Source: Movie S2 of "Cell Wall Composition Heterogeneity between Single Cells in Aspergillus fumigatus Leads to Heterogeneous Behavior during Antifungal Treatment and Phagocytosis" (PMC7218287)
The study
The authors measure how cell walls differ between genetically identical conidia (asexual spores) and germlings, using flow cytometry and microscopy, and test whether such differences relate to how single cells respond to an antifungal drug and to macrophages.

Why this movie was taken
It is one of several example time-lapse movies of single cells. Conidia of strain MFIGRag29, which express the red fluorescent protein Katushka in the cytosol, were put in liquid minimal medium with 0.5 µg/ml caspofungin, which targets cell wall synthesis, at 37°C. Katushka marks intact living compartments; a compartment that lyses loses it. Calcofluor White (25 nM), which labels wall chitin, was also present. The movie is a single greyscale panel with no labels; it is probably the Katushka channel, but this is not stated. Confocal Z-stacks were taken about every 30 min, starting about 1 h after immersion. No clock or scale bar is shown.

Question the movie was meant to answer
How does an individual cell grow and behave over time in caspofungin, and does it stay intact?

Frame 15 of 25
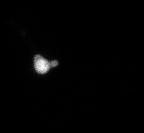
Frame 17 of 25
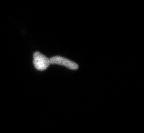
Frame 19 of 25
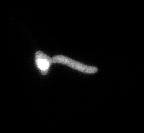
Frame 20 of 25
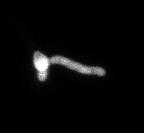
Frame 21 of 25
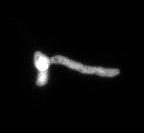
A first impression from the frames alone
Spore body brightens sharply one scan before it starts a third germ tube. Frames show: the body jumps to display ceiling between about 9 and 9.5 h while the second tube hardly changes, and the third outgrowth appears on the body at about 10 h. A smaller rise in body signal (frames 13-15) also accompanied the loss of the first tube and the start of the second. Established: hyphae generally branch when supply of vesicles and cytoplasm exceeds what existing tips use. Inference: if the second tube's neck became closed or poorly conducting, the body's output could no longer reach that tip and would build up until a new polarity site formed. Sealing would then create the next tip as well as limit damage. One cell and two rises, so the order may be chance, and clipping hides the size of the rise.

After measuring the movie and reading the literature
Spore body brightens modestly before a third tube
The spore body of one drug-treated mould germling did brighten by about an eighth just before it grew a third tube, but the apparent jump is mostly a steady rise meeting the display limit, and the tube said to be cut off kept growing.

What the explanation needs, and lacks, comes first: exchange across the neck and the septum's state at frames 17-18 cannot be tested in this movie, and there is no drug-free second outgrowth.

The germling loses its first tube, grows a second, then starts a third from the spore body. The first reader saw the body jump in brightness one scan earlier and proposed that a closed neck had dammed its output.

In this one event a rise is real but modest. The body touched the display ceiling from frame 14; pixels at the ceiling rose from 10 to 49 between frames 17 and 18, while body signal rose 12 %. A barely clipped ring rose 16 %. It is the largest step after germination in four of five regions measured, though in the largest disc 14->15 is nearly equal. The whole cell's Katushka rose about 1.2-1.3-fold per scan in frames 15-22 with no break at frame 18. The bulge follows at frame 19.

The closed-neck explanation is not supported. The second tube kept lengthening (37, 44, 54, 64 px) and gaining signal (30k to 66k), with no dark gap at its base. In its favour, extension was slowest at 17->18, and the body survived when this tube lysed at frame 23; but that shows sealing only by then. A sealed tube may feed itself, as in A. niger (PMC5519613), so growth does not exclude closure.

A weaker idea remains. Over six later outgrowths in three drug-treated cells, the scan before had an above-median body gain in three or four, depending on region. S3 shows it before tubes 2 and 3 but not 4; S1 does not show it clearly. The pooled test gives p=0.034 and 0.02-0.07 over five overlapping regions, but 0.08 without the discovery event and 0.26 when scans after tube loss also go. A tube first growing along the optical axis would also brighten the body.

The source paper reports partial lysis, regrowth and the value of septa; Fig 5 and Text S1 hold no body time course. New tips from surviving compartments are known in caspofungin and after laser cutting. I conclude that steady accumulation meeting a display limit explains most of the finding; a small surplus before some tubes is possible, its cause untested. Unsaturated stacks of many cells with the Calcofluor channel would settle it.

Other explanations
1. Neck closed, output dammed, new tip results (first reader): about 6 % for frames 17-18. Decisive tests (bleaching across the neck, septum label at frames 17-18) cannot be run; the Calcofluor channel is not in the movie. For: body share rises; tube extension is slowest at 17->18 (7 px, against 9 before and 10 after). Against: tube keeps lengthening and gaining 11-12k per scan; no dark gap at the neck (minimum 135-137), though a thin septum would be invisible. The body survived lysis of tube 2 at 22->23, so the neck was closed or closable by then only. A sealed tube may sustain itself, so growth does not exclude closure.
2. Open neck with a small surplus in the body before a new tip: about 13 %. For: mean gain before 6 outgrowths 8.4 % against 4.8 % shuffled, p=0.034 one-sided; p=0.02-0.07 over five regions. Against: 2-3 of 6 events show no such gain; four lags were tried; without the discovery event p=0.078, without scans after tube loss p=0.078, without both p=0.26.
3. Third tube first growing along the optical axis, adding thickness before it shows sideways: about 10 % as the main cause. Brightening would then be an early view of the outgrowth. Not testable in a projection.
4. Focus or laser change: under 5 %; tube mid-line rose 5 %.

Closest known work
PMC5519613 (opened in passages), nearest: in A. niger, cutting the apical compartment raised branching of the second from 30 % to 93 %; the response was lacking without Woronin bodies. Same: a compartment starts new tips after its neighbour is lost, as at frames 14-15. Differs: laser cuts in hyphae, no drug, no cytosolic signal before branching in the passages read; at frames 17-20 no neighbour had just been lost.
PMC7218287 (source, opened): same cells, regrowth, no body time course.
PMC12884456 (opened): caspofungin, cytosolic YFP, tip lysis then subapical branching and regrowth; hyphae, not spore bodies.
PMC11069582 (opened): new tips behind blocked septa, and a shift to lateral branching in caspofungin.
PMC4576100 (opened): lysis, septum formation, intrahyphal growth, hyperbranching.
PMC8809332 (opened): septa needed to survive cell wall stress in A. nidulans.
PMC4364911, PMC12704382 (not opened, abstracts): vesicle supply and tip extension.
Left as new: only the modest body rise in the scan before some new tubes.

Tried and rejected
- Per-frame display rescaling: rejected (frame 25 peaks at 12).
- Censored sphere fit: too noisy to fix the step size (279 then 357 in neighbouring frames).
- Stub as an internal control: 139, 143, 164, 127 in frames 17-20, placement-sensitive.
- Neck gap as a septum sign: none seen; resolution too low to exclude one.
- Upper S1 cell: tracking failed from frame 9, not used. The S1 scan ending at frame 11 stays in the shuffle tests although the touching neighbour lyses in it.
- Shuffle tests: nominal p=0.034; not robust to removing events; p=0.072, 0.024, 0.021, 0.032, 0.024 over five overlapping regions, which are not independent.
- Photobleaching, septum timing and drug-free later outgrowths: cannot be tested here.

